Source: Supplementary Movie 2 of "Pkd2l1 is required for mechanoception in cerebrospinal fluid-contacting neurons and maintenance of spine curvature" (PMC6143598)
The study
The authors examine how CSF moves in the central canal of the spinal cord in zebrafish embryos, what motile cilia contribute, whether CSF-contacting neurons sense the fluid, and whether this matters for the shape of the spine.

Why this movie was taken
It is part of the basic description of fluid movement in a wild-type embryo. Fluorescent beads (yellow-green, 0.02 µm, shown in grey) were injected into the hindbrain ventricle as tracers of the CSF; bright spots are bead signal inside the central canal, the long horizontal band. By the methods, embryos were 24-26 h old, embedded in agarose and paralysed with α-bungarotoxin, so muscle contraction should not move the fluid. Cilia and neurons are not labelled. Single panel, spinning disk confocal, 10 images per second, played in real time; 200 frames, about 20 s. Scale bar 20 µm. The paper's matching still is a lateral view; which end is rostral and which side dorsal is not marked in the frames.

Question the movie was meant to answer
Do particles in the central canal move, and if so, with what pattern?

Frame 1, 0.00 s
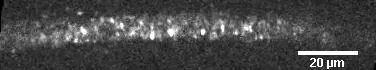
The central canal is the fluid-filled lumen of the embryonic spinal cord, continuous with the brain ventricles and lined by neuroepithelial cells. In zebrafish at this age, other work shows that motile cilia project into this lumen, many from floor plate cells on the ventral side, and that CSF-contacting neurons extend an apical process into it. Beating cilia can drive CSF locally; at this scale viscosity dominates, so fluid should stop almost as soon as the driving force does. With the muscles paralysed, the candidates left are cilia, pressure from the heartbeat, and diffusion. The beads will show whether CSF drifts one way, moves in opposing streams, or merely jitters.

At this moment the canal is already loaded with tracer: beads injected into the hindbrain ventricle have reached the cord, so the two compartments are connected. They fill a lumen roughly 7–8 µm across, while the surrounding tissue stays nearly free of signal, so the epithelium is largely retaining them. The brightest spots, a micrometre or more wide, are probably bead clusters, since single 20 nm beads would appear smaller. Signal fades toward both ends, perhaps where the canal leaves the focal plane. One frame cannot reveal flow or its direction.

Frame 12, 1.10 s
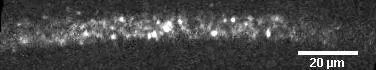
CSF is being stirred, not carried along as a single column, and particles already run in both directions. One bright bead cluster in the half of the canal nearer the scale bar travels about 4 µm toward the scale-bar end in 0.7 s, then stalls. Far from the scale bar, a fainter mid-canal cluster covers about 7 µm the opposite way in 0.8 s. Between them, the largest cluster barely advances, then lifts away from the wall as another spot descends, until the two overlap in mid-canal. Specks just outside the lumen hold still, so the tissue is not moving and the motion belongs to the fluid.

Brownian motion should move a cluster of several hundred nanometres only about 1–2 µm in this time, so the longest runs probably need active driving. Because neighbours move differently, local forces such as beating cilia fit better than one pressure pulse pushing everything together. Averaged along the canal, bead signal on the side facing the scale bar drifts toward the scale-bar end at about 1 µm/s, but the far half shows no settled direction yet. The crossing paths may be small swirls near cilia, though no cilia are labelled.

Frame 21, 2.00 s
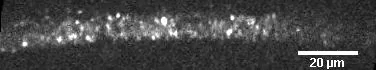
CSF is flowing in opposite directions along the two sides of the canal, with transverse stirring superimposed. On the side facing the scale bar, one cluster keeps advancing about 5 µm toward the scale-bar end in 0.9 s, too far and too steadily for diffusion. In the other half of the canal, another cluster drifts 2–3 µm the opposite way while climbing toward the far wall. Other bright clusters near either wall barely move, but the bead signal averaged along the canal agrees with these two: about 1 µm/s toward the scale-bar end on the near side, and about 1 µm/s the other way across the far half. Two weak streams are therefore already present, although single particles follow them unevenly.

The overlapping clusters part: one rises about 2 µm toward the far wall, while a spot apparently emerging from the overlap drops to the near wall within 0.4 s and then lingers there. They had therefore crossed rather than fused, although identities through the overlap are uncertain. Such rapid crossing followed by a pause fits a bead passing through a swirl and then reaching slow fluid or sticking at the epithelium. Locally beating cilia remain the likeliest driver; a heartbeat pulse alone would not readily explain opposing motion.

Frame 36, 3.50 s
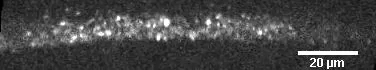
CSF keeps its two opposing lanes, and a particle probably changes lane. Along the wall facing the scale bar, a cluster travels about 6 µm toward the scale-bar end in 1.2 s, then stalls. Nearer the scale-bar end, the cluster that had been running the same way along the near side is lost at 2.1 s; at 2.2 s one of similar brightness appears in mid-canal, 2–3 µm further back, and covers about 4 µm the opposite way in 0.6 s, slowing as it rises toward the far wall. This is probably the same cluster, lifted across the boundary and caught by the other stream. A far-wall cluster that had been nearly stationary follows, drifting 4–5 µm in the same direction, mostly after 2.5 s.

The run along the near wall probably spans more than one heartbeat without reversing, so cilia fit better than cardiac pulsation. If cilia push fluid along one wall of a narrow canal that is nearly closed at its tail end, incompressible CSF must return along the other. Transport is still uneven: the largest cluster shifts only about 1 µm, perhaps tethered or in slow fluid, while spots beside it rearrange within tenths of a second, suggesting local swirling, although their identities are uncertain.

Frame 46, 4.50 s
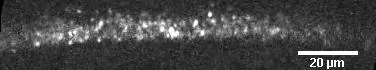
Opposing CSF lanes persist and now visibly exchange particles. In the far half of the canal, one cluster moves steadily about 4 µm away from the scale-bar end in 1.0 s, and a neighbour nearer the far wall covers about 3 µm the same way, slowing as it goes. In the other half of the field, a cluster starting on the near-wall side creeps 1–2 µm toward the scale-bar end, crosses the midline by about 3.8 s, then reverses and travels about 4 µm the other way. That turn is what two adjacent opposing streams should do to a particle stirred across the boundary, and a single to-and-fro pressure wave would not readily produce it.

The largest cluster is evidently not firmly tethered, as I had suggested. It drifts toward mid-canal, then drops about 2 µm toward the near wall between 4.3 and 4.5 s, overlapping another spot. Such an abrupt crossing probably reflects a local swirl from nearby cilia, though these remain unseen.

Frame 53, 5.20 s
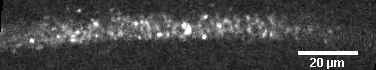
Opposing CSF streams now act on neighbouring particles in the same short stretch of canal, the clearest case so far. The largest cluster, on the side facing the scale bar, is carried roughly 3–5 µm toward the scale-bar end in 0.7 s, which further weakens the idea that it was tethered. A cluster in the far half moves about 3.5 µm the other way, while one nearer the far wall drifts only about 1.5 µm. That gradient suits viscous flow, in which fluid slows to rest at the epithelium.

When the two larger clusters come level, the far one descends and the largest lifts about 1.5 µm within the last 0.1 s, bringing them into contact or overlap, probably because shear or a local swirl turns them together. Two flanking clusters sink about 2 µm toward the near wall by 5.0–5.1 s and then linger, so transport along that side remains patchy. Uneven ciliary driving could explain this, as could slow fluid or sticking at the wall.

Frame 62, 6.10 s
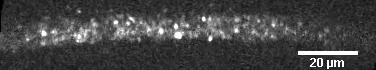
Between the opposing streams, CSF is now turning a pair of clusters around each other. The largest and its smaller partner make almost one full turn in 0.9 s. The smaller passes beneath the largest toward the scale-bar end, then ends up above it, so their earlier contact was not fusion, although identities blur where they overlap. This is the sense of rotation the opposing lanes should impose, but the turn looks faster than their gentle shear would readily produce, so a local swirl, probably from nearby cilia, seems likely.

Once lifted into the far half, the largest cluster reverses and travels about 4 µm away from the scale-bar end by 6.0 s, then drops to the near wall. Another far-half cluster drifts similarly, while a near-wall one moves about 2.5 µm the other way, then stalls. Direction therefore depends on position across the canal. One flanking cluster lingering near the wall lifts about 2 µm after 5.8 s, favouring slow fluid over firm sticking there.

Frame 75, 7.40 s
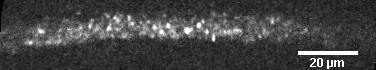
Opposing CSF transport continues at about its usual strength, although single clusters follow it untidily. Averaged along the canal, the near side still moves at 1–1.7 µm/s toward the scale-bar end and the far half at 1.1–1.6 µm/s the other way. On the side facing the scale bar, the largest cluster resumes its run of about 3 µm toward the scale-bar end by 7.2 s, then lifts about 1 µm. Across the canal, a cluster sinks about 2 µm from the far wall while drifting 1–2 µm the other way, and another farther along that wall travels about 3.5 µm in this direction by 6.8 s, then nearly stops.

One cluster breaks the pattern: it rises 2–3 µm into the far half yet creeps about 3 µm toward the scale-bar end. A local eddy, probably cilia-driven, could carry it, or it may sit at a different depth in the canal's cross-section.

A near-wall cluster stays within about half a micrometre along the canal after 6.3 s while the largest advances beside it. At this spot, sticking to the epithelium or snagging on a cilium now seems likelier than merely slow fluid.

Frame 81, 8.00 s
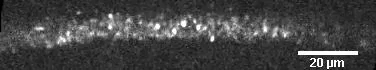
CSF carries out a clear exchange between its opposing streams. In mid-canal, the largest cluster rises about 2 µm into the far half, drifts about 1.5 µm away from the scale-bar end by 7.7 s, then stops advancing. Its neighbour on the side away from the scale bar holds level until about 7.6 s, drops 1.5–2 µm by 7.8 s and then moves about 2 µm toward the scale-bar end. One rising while the other sinks fits a local swirl turning in the sense the two streams impose. Its driver is probably nearby cilia, although none are visible.

Nearer the scale-bar end, both streams are visible in one stretch: after 7.6 s a near-wall cluster moves about 1 µm toward that end, while one in the far half moves 1.5–2 µm the other way. Averaged along the whole canal, however, only the far stream holds, at about 1.3 µm/s; the near-side stream falters in this short interval.

The lingering near-wall cluster again stays put as others move, strengthening the case for sticking or snagging there.

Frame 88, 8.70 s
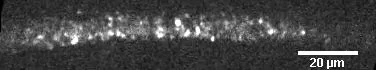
CSF repeats the exchange between its opposing streams, and one cluster shows direction changing as it crosses the canal. In the half away from the scale bar, this cluster first drifts slightly under 1 µm away from the scale-bar end, sinks about 2.5 µm to the near wall, and after 8.2 s moves 1.5–2 µm back the other way. In mid-canal, the largest cluster holds until about 8.4 s, then drifts about 2 µm away from the scale-bar end while its neighbour passes beneath it, ending about 4 µm nearer that end. They touch or overlap briefly and separate, so they did not fuse.

Opposing transport spans much of the visible canal: a near-wall cluster far from the scale bar creeps about 2 µm toward it, while a far-half cluster near the scale bar travels about 1.5 µm the other way by 8.2 s, then stalls as it approaches the far wall. Such spread suggests many local drivers, probably cilia. The lingering near-wall cluster remains fixed amid this flow, probably stuck to the epithelium.

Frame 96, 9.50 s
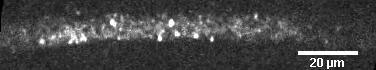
CSF keeps both opposing streams, although the bright clusters near the wall facing the scale bar hardly advance. The fainter bead signal on that side still drifts toward the scale-bar end at about 1.1 µm/s on average, so the stalled clusters are poor tracers of the fluid there, probably because they sit in the slowest layer or adhere. In the far half the average is almost 2 µm/s the other way: the largest cluster holds until 9.1 s, then drifts about 2.5 µm, and a far-wall cluster nearer the scale bar moves about 1.5 µm.

Transverse exchange continues. A smaller cluster climbs 2–3 µm to the largest's side by 9.0 s, then sinks as far by 9.5 s while drifting away from the scale bar, the same turning sense as before. Farther along, one cluster also rises into the far half while its partner drops. Separate swirls suggest several local drivers, probably cilia.

Another cluster sinks to the near wall and lingers, as expected where flow slows at the epithelium; the long-fixed one remains put.

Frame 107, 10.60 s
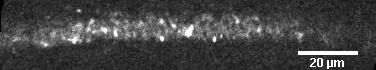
CSF shows both opposing streams again, and the largest cluster samples each in turn. It hardly advances along the far half until 9.7 s, sinks about 3 µm across the canal by 10.4 s, briefly lifting on the way, then runs about 3 µm toward the scale-bar end in the last 0.2 s. Meanwhile, a far-wall cluster nearer that end travels about 5 µm the opposite way from 9.9 s. Again a particle's direction follows its position across the canal.

As the largest cluster descends, it overlaps its smaller neighbour; a spot then separates on its far-wall side, probably that neighbour, though identities blur. Another near-side cluster moves about 2 µm against the return stream, then apparently lifts into contact with the largest, so local swirls, probably cilia-driven, still disrupt the lanes.

Two near-wall clusters shift by less than about 1 µm, consistent with adhesion or very slow fluid beside the epithelium.

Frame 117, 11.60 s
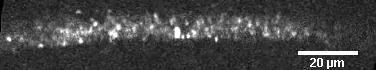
CSF again routes one cluster along a loop between its opposing streams. The largest cluster, which had just begun running toward the scale-bar end, lifts about 1 µm, halts by 10.8 s, then is carried about 4–5 µm the other way by 11.4 s, before sinking about 2 µm to the near wall. Meanwhile one of the two lingering near-wall clusters comes loose: it creeps at first, gains speed after 11.1 s, and covers about 3 µm toward the scale-bar end before meeting the largest from beneath. Its pause therefore reflected slow fluid or weak, reversible attachment; its neighbour shifts only about half a micrometre and still looks stuck.

On the largest cluster's other flank, a spot drops about 2 µm to the near wall. It may be the smaller partner swept underneath, which would fit a swirl, probably cilia-driven.

Farther from the scale bar, a near-wall cluster apparently drifts about 3 µm against the return stream, so that lane is not continuous along this wall.

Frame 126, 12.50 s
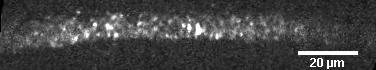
CSF in the near half now carries the group of clusters toward the scale-bar end, reversing the largest cluster's previous run once it has sunk toward that wall. The largest nudges about 1 µm that way by 11.8 s, merges optically with smaller neighbours, and the brightest body ends 6–7 µm ahead of its starting point. Identities through the overlap are uncertain, but the group as a whole shifts about 4 µm, which again exceeds diffusion.

The group also deforms and breaks up: by 12.5 s two smaller pieces trail in mid-canal behind the brightest. Shear between the lanes, plus swirls probably driven by unseen cilia, could separate loosely associated clusters this way.

The long-fixed near-wall cluster rises about 1 µm yet barely moves along the canal. That suggests a flexible hold, perhaps on a cilium or apical process, rather than flat adhesion. Farther from the scale bar, a far-half cluster stays nearly stationary, so transport remains patchy.

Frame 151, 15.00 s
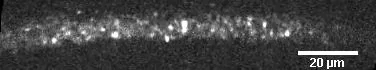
CSF keeps its two opposing streams while clusters continue to cross between them. The largest cluster holds its place along the canal until 13.8 s, sinking about 1 µm, then rises about 2 µm and is carried about 4 µm away from the scale-bar end. Two smaller neighbours had already moved about 3 µm that way by 13.3 s. One of them probably then drops to the near wall and lingers after 14.2 s, where fluid should be slowest.

On the near side, the long-fixed cluster comes free: after holding its place for about 6 s, it moves continuously about 4 µm toward the scale-bar end between 12.5 and 13.1 s, then slows beside another near-wall spot. Its attachment was therefore reversible, and the stream was flowing past it. Far from the scale bar, a near-wall group also advances 3–5 µm beside a cluster that barely moves, so this stream recurs along the cord.

Near the scale-bar end, a cluster instead drifts 2–3 µm against the near-side stream as it sinks, so the lanes remain locally disrupted, probably by cilia-driven swirls or flow at another depth.

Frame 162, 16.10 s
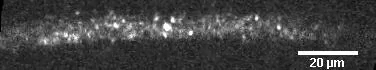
CSF separates two overlapping clusters into opposite lanes. The largest is carried steadily about 6 µm away from the scale-bar end; its companion peels off on the near side, sinks, and moves about 3 µm the other way, mostly in the last 0.2 s. The largest keeps its direction even after sinking slightly below mid-canal, so the boundary between streams probably lies nearer that wall here, or the two differ in depth.

A smaller neighbour climbs about 2 µm and slips over the largest's far-wall side as that passes beneath. This is opposite to the turn the lanes should impose, so a local disturbance, probably from unseen cilia, or slower fluid beside the far wall may be responsible.

Nearer the scale bar, a far-half cluster covers about 3 µm by 15.6 s, then stalls as it rises to the wall, as no-slip flow predicts. Farther away, a near-wall cluster apparently lifts about 3 µm into the far half with little axial drift. The newly settled near-wall cluster still lingers, lifting only about 1 µm.

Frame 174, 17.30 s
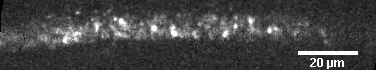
CSF again swaps neighbouring clusters between its opposing streams. The largest cluster stops its run away from the scale-bar end, sinks about 3 µm to the near wall by 16.9 s and, from the start of this descent, moves 2–3 µm back the other way. The smaller cluster beneath it, probably the lingering near-wall one, holds until about 16.5 s, then rises 2–3 µm and travels 3–4 µm away from that end. Its release favours slow fluid or weak, reversible attachment. The far-wall neighbour follows the largest down and overlaps it, so a swirl probably draws both toward that wall; beating cilia are the likeliest driver, though unseen.

Nearer the scale-bar end, a near-side cluster first sinks while moving about 2 µm toward that end, then runs about 5 µm against the near-side stream, lifting from the wall after 16.7 s. The interruption is local, and recurs where one was seen around 14–15 s: averaged along the canal, the near side still moves at about 1 µm/s, and it is the far stream that is weakest now, at about 0.5 µm/s. Between these sites, a far-half cluster still drifts about 2 µm away from the scale-bar end, while a near-wall one advances only 1–2 µm the other way.

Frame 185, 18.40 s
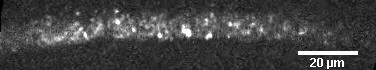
CSF resumes clear transport toward the scale-bar end along the near side, at two well-separated sites. The largest cluster, overlapping a neighbour, creeps until 17.7 s, then speeds up, covering about 4 µm in all, over 2 µm of it between 18.0 and 18.2 s, while the pair changes orientation as if tumbling. Far from the scale bar, a near-side group advances about 6 µm by 18.2 s. A speck just outside the lumen stays put, so this is not tissue drift.

The cluster released earlier into the opposing stream stops advancing, sinks about 2 µm to the near wall and, after 18.2 s, moves 1–2 µm toward the scale-bar end. It has thus completed a loop between lanes, probably through a cilia-driven swirl.

Nearer that end, two clusters pass in opposite directions: the far one drifts 1–2 µm away, while the near one advances almost 3 µm, then vanishes after 17.7 s, probably leaving the focal plane. CSF must therefore also move in depth, which this single plane cannot follow.

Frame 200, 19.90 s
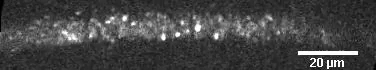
CSF ends the movie still circulating: opposing streams carry beads both ways, and local turnover passes them between lanes. The largest cluster covers about 3.5 µm toward the scale-bar end by 19.4 s, then stops advancing and lifts about 2 µm. A smaller cluster, probably its former companion, separates into the far half and travels nearly 5 µm the other way between 19.2 and 19.6 s. It then sinks to the near wall and turns back about 1 µm.

The next cluster away from the scale bar traces a smaller loop in the same sense: it rises, drifts back about 1 µm, sinks, then advances about 2 µm. Neighbouring loops suggest several local drivers, probably motile cilia, though unlabelled cilia leave this untested here. A speck outside the lumen stays put.

Over 20 s, particles move bidirectionally according to their position across the canal, with pauses, reversals and probable movement in depth. The largest cluster, if followed correctly through its overlaps, has made about four loops yet never left the same 12 µm of canal, so a standing recirculation probably holds it there.

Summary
The central canal is a narrow, CSF-filled lumen lined by neuroepithelium. Beads injected into the hindbrain ventricle had already reached it at 0 s and stayed largely within it. Clusters ran both ways within the first second, and by 1–2 s two opposing streams were present, persisting to 19.9 s. Averaged over the movie, bead signal moves at 1–1.5 µm/s toward the scale-bar end in a thin layer beside the wall facing the scale bar, reverses about 3 µm from that wall, and moves at about 2 µm/s the other way beyond it. Clusters repeatedly crossed between streams: a pair circled at 5.2–6.1 s, neighbours exchanged sides at 7.4–8.7 s, and one cluster completed a loop by 18.4 s. Transport was patchy: clusters paused near the walls, the near stream faltered at 7.4–8.0 s and the far one at 16.1–17.3 s. With muscles paralysed and opposing directions side by side, beating cilia are the likeliest driver. In other work, ventral cilia tilted toward the tail push CSF caudally and pressure returns it dorsally (PMC6989091). Neither cilia nor heartbeat was tested here.

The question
Yes, particles move, and their pattern is bidirectional with local swirling. The evidence is the average profile across the canal, which reverses in both halves of the movie, and single cases such as 4.5–5.2 s, when neighbours moved oppositely in one stretch, and 9.5–10.6 s, when the largest cluster turned after crossing the canal. Runs of 4–6 µm in about a second exceed expected diffusion, and specks outside the lumen stayed still. Exceptions at 7.4, 11.6 and 14–17 s show the lanes are not continuous in this plane. The axes are unmarked. If the wall facing the scale bar is ventral, the scale-bar end is caudal, given the ventral-to-caudal flow found in other embryos (PMC6089837). The thin near layer, close to the 2.7 µm height reported for ventral cilia at 30 h (PMC6989091), fits that, but it remains a guess.

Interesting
First, the swirls stay in place. At two sites about 35 µm apart, the near stream is fastest, at roughly 2.5 µm/s, and then turns away from the wall. At one of them the largest cluster made about four loops within 12 µm of canal. Recirculation between active ciliary patches, or between cilia beating at different rates, is predicted by modelling (PMC6989091). Such cells would mix solutes across the canal and delay their spread along it. I am fairly sure of the loops, not their cause. Imaging labelled cilia with beads, then comparing immotile-cilia mutants, would test it.

Second, some clusters linger near the wall and later move: one from about 6.3 to 12.4 s, another from about 14.2 to 16.5 s. The first held still while the near stream flowed past, so weak binding to cilia or apical processes is likely there; others may simply sit in slow fluid. Differently coated beads and labelled membranes could separate these.

Third, bright clusters run against the near stream near the scale-bar end at 14–15 and 16–17 s, where mid-canal flow slants toward the near wall, away from that end, throughout the movie. A fixed local eddy therefore fits better than an intermittent failure, but one plane cannot exclude return flow at another depth. Fast volumetric tracking with cilia beat maps, synchronised to the heartbeat, could distinguish these and any cardiac contribution.

